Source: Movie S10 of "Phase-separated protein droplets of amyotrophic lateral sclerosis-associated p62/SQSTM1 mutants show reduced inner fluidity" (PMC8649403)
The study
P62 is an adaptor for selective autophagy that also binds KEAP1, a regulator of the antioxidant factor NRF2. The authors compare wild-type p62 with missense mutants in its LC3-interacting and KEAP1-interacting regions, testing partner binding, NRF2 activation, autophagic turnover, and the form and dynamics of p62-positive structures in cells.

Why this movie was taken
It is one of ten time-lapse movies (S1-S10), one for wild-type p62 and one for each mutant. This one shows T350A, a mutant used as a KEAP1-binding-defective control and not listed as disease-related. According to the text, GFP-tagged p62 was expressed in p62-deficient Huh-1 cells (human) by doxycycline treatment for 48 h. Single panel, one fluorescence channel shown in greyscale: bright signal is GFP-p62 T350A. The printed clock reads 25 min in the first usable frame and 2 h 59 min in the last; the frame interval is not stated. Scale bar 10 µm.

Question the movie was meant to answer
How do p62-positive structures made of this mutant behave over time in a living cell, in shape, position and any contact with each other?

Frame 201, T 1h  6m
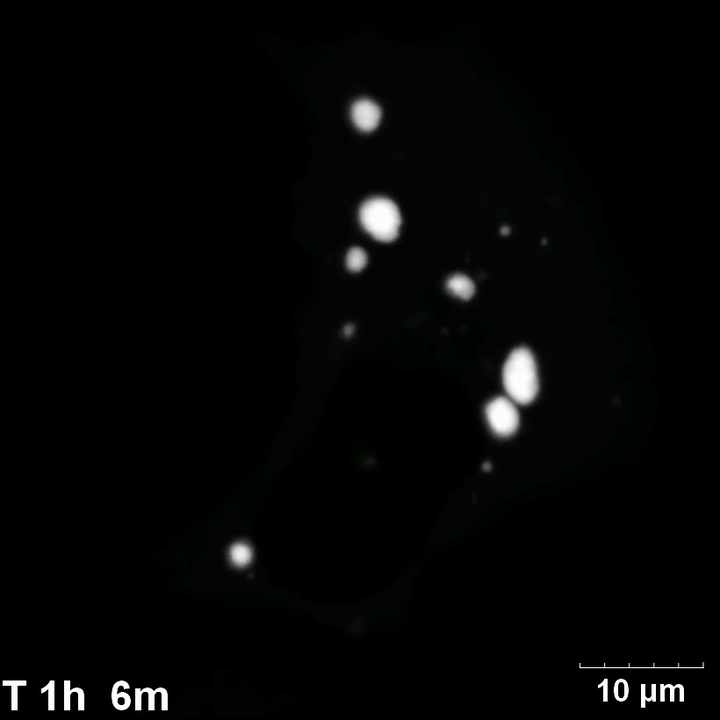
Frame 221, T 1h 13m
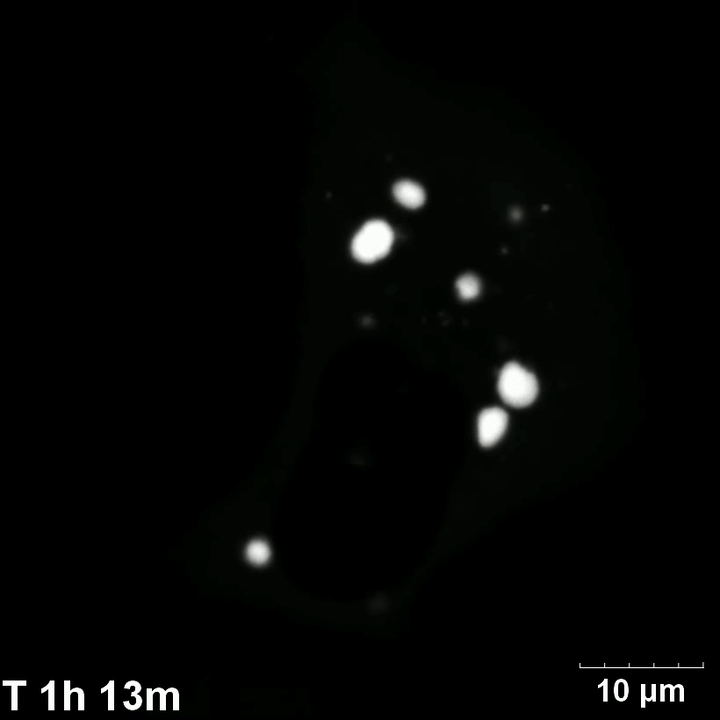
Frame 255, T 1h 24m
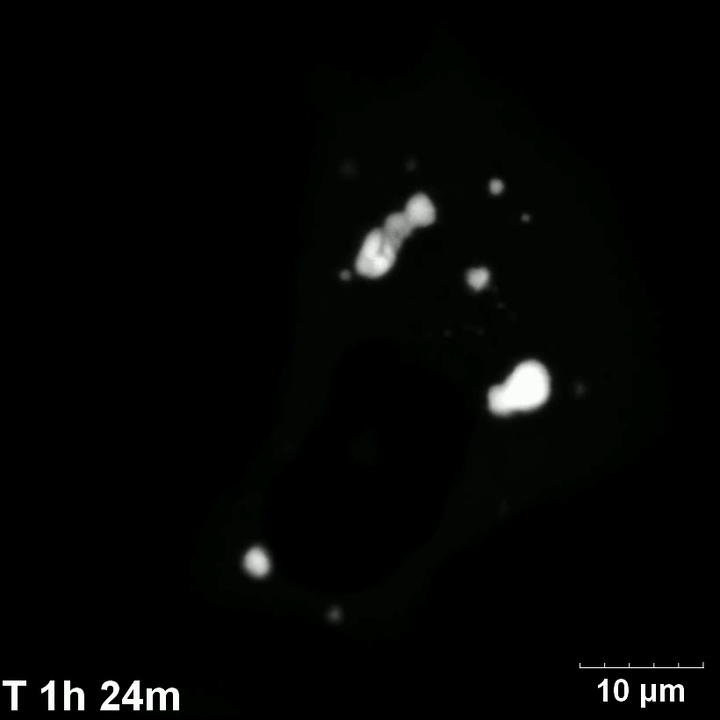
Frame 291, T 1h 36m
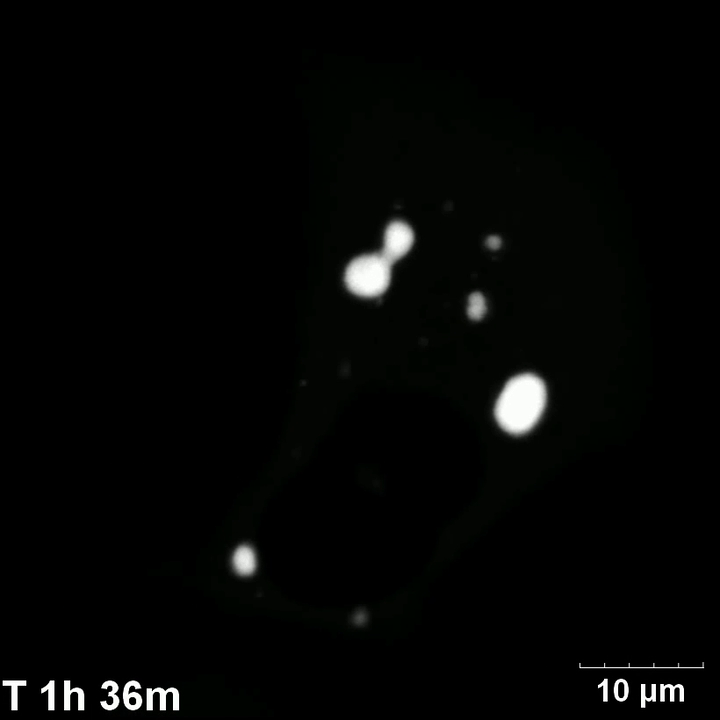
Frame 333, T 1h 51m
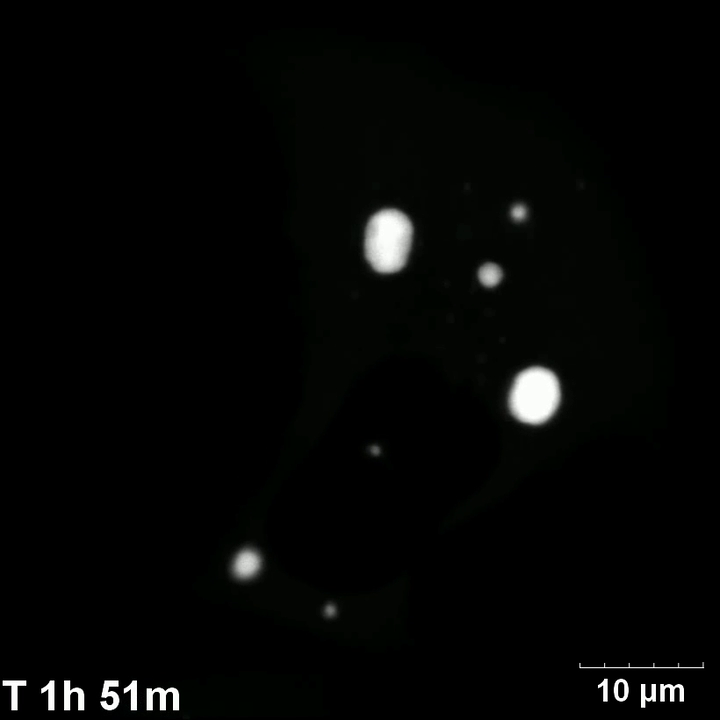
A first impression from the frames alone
Before joining, a T350A condensate extends a dim, hollow, loop-like lobe instead of a simple liquid neck. Seen: the bright oval body elongates at about 1h 17m. At 1h 22m its end facing the uppermost condensate is a much dimmer lobe with a dark centre, like a ring in section. By 1h 24m dim material crossed by dark streaks bridges the two bodies, and by 1h 31m it has condensed into a dumbbell. Two simple drops should join through a short neck that widens after contact; here one body seems to spread thinly around something before contact. Known: p62 condensates can wet autophagic membranes in other work. Inference: the material may be wetting and partly wrapping a p62-excluding object about 1-2 µm across (vesicle, lysosome, lipid droplet, forming autophagosome), which then serves as the bridge for fusion. A thin lobe tilted out of the optical plane could also look dim and hollow.

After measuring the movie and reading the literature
A p62 droplet turns briefly hollow before merging
In one living cell, one end of a p62 protein droplet became a dim lobe, with a dark centre for a single 30-second time point, just before it joined its neighbour; spreading around an unlabelled object would explain this but was not tested.

p62 collects ubiquitin-tagged material into liquid-like bodies that autophagy can remove. When two meet they should round up together. The first reader noticed that a T350A body grew a dim, hollow lobe before joining its neighbour. What lies in the dark centre cannot be tested here: there is one plane, one colour and no organelle marker.

The lobe itself is real, in one event. At frame 248 its centre is 80 grey levels between rims of 129 and 149, and the weakest part of the rim is 23 levels higher than the centre, ten times pixel noise. The ring is about 1.3 µm across. The intensity between the two bodies stays at its separated level through 248 and rises from 249, so the ring precedes visible contact. The closed ring exists in one real frame, since every third file frame is a duplicate, and it was seen in 1 of about 5 mergers in this movie.

Several measurements pull the other way. Neighbouring droplets broaden or dim somewhat between 240 and 258, so a small focus change is possible, though at 248 the middle droplet is sharp. The pair's in-plane signal rises after 255. The lower-right pair also forms a dim, notched lobe, but after a neck has appeared. The deepest hole in the movie, at 468, is in a droplet that is not merging.

Support for wetting comes mainly from another movie. In S7 (S349T) one small body forms caps on opposite sides of a dark gap about 1.6 µm wide, intermittently for about 40 minutes. That resembles a liquid wetting a round object. It is 1 of 5 other movies; none of the 5 showed a hollow lobe leading into a merger, and the other four, wild type included, gave no closed hole deeper than 10 levels. Open caps escape that detector.

I put transient wetting or wrapping of a p62-excluding object at about 50% for S10. Mechanical folding of a soft gel and a tilted or slightly defocused lobe remain open. The further claim, that the object helps the bodies fuse, rests on position alone in one event.

In the passages read, the paper says only that droplets move and fuse; the figures seen show circularity, size, number, FRAP and marker localisation. The FRAP images in Figs S3 and S4 were not opened. The nearest opened paper shows p62 layers around lipid droplets in fixed cells; vesicles inside p62 gels are also known. What is left as new is a live record of one large body passing between solid and hollow near a merger.

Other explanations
1. Deformation of a soft gel-like body by moving cytoskeleton or organelles, with thinning or folding into a loop but no wetting: about 23%. For: pointed, changing lobes at both pairs; reduced mobile fraction of T350A. Against: S7 caps look like wetting, but in a different mutant. 
2. Thin lobe tilted or partly out of plane, or small focus change: about 17%. For: neighbours broaden or dim somewhat over 240-258, pair signal rises later, softer edge. Against: at 248 the middle droplet is sharp; tilt explains dimness more easily than a ring. 
3. Internal vacuole of dilute phase, with no object, perhaps from the earlier merger at 1h09-1h13: about 9%. For: the 468 hole in a compact droplet. Against: about 9 min delay, and the hole lies in a thin edge lobe. 
4. Display or compression artefact: about 1%; structures span many pixels and evolve between real frames.

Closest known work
Nearest, opened: PMC12669770: p62 layers enwrap lipid droplets about 520 nm wide in ATG5-depleted RPE1 cells, with circular p62 rims in cryo-confocal images. Same: p62 rim around a p62-free core. Differs: fixed, smaller, stalled autophagy, no droplet merging; the core is identified there and not here. 
PMC7782522 (opened), same laboratory: p62 gels contain numerous vesicles by immuno-EM in hepatocytes; gels fuse in Huh-1 cells. No live hollow lobe in passages read. 
PMC11574277 (opened): OPTN/NDP52 sheet-like condensates wet mitochondria; cites p62 condensates bending autophagosomal membranes (Agudo-Canalejo 2021, not opened). Different adaptor and organelle. 
PMC10643672 (opened): ATG9/ATG16L1 vesicles gather around p62 bodies. 
PMC10203268 and PMC8468574 (abstracts only): reconstituted condensates, including hollow ones, wetting membranes; hollow-shell tau droplets. 
Left as new: a live record of one large p62 body changing between solid and hollow within minutes of a merger.

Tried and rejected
Bleaching, pixel noise and gross defocus rejected as sole causes; small focus change not excluded. Duplicate frames exist but do not create the hole. Link to KEAP1 loss: not testable with one field per mutant; S349T, which recruits KEAP1, shows caps, so KEAP1 loss is not needed for caps, and G351A, which hardly recruits it, gave 0 holes. A general link of holes to mergers is not supported: the deepest S10 hole is outside a merger. First hole scan gave no output and was rerun.

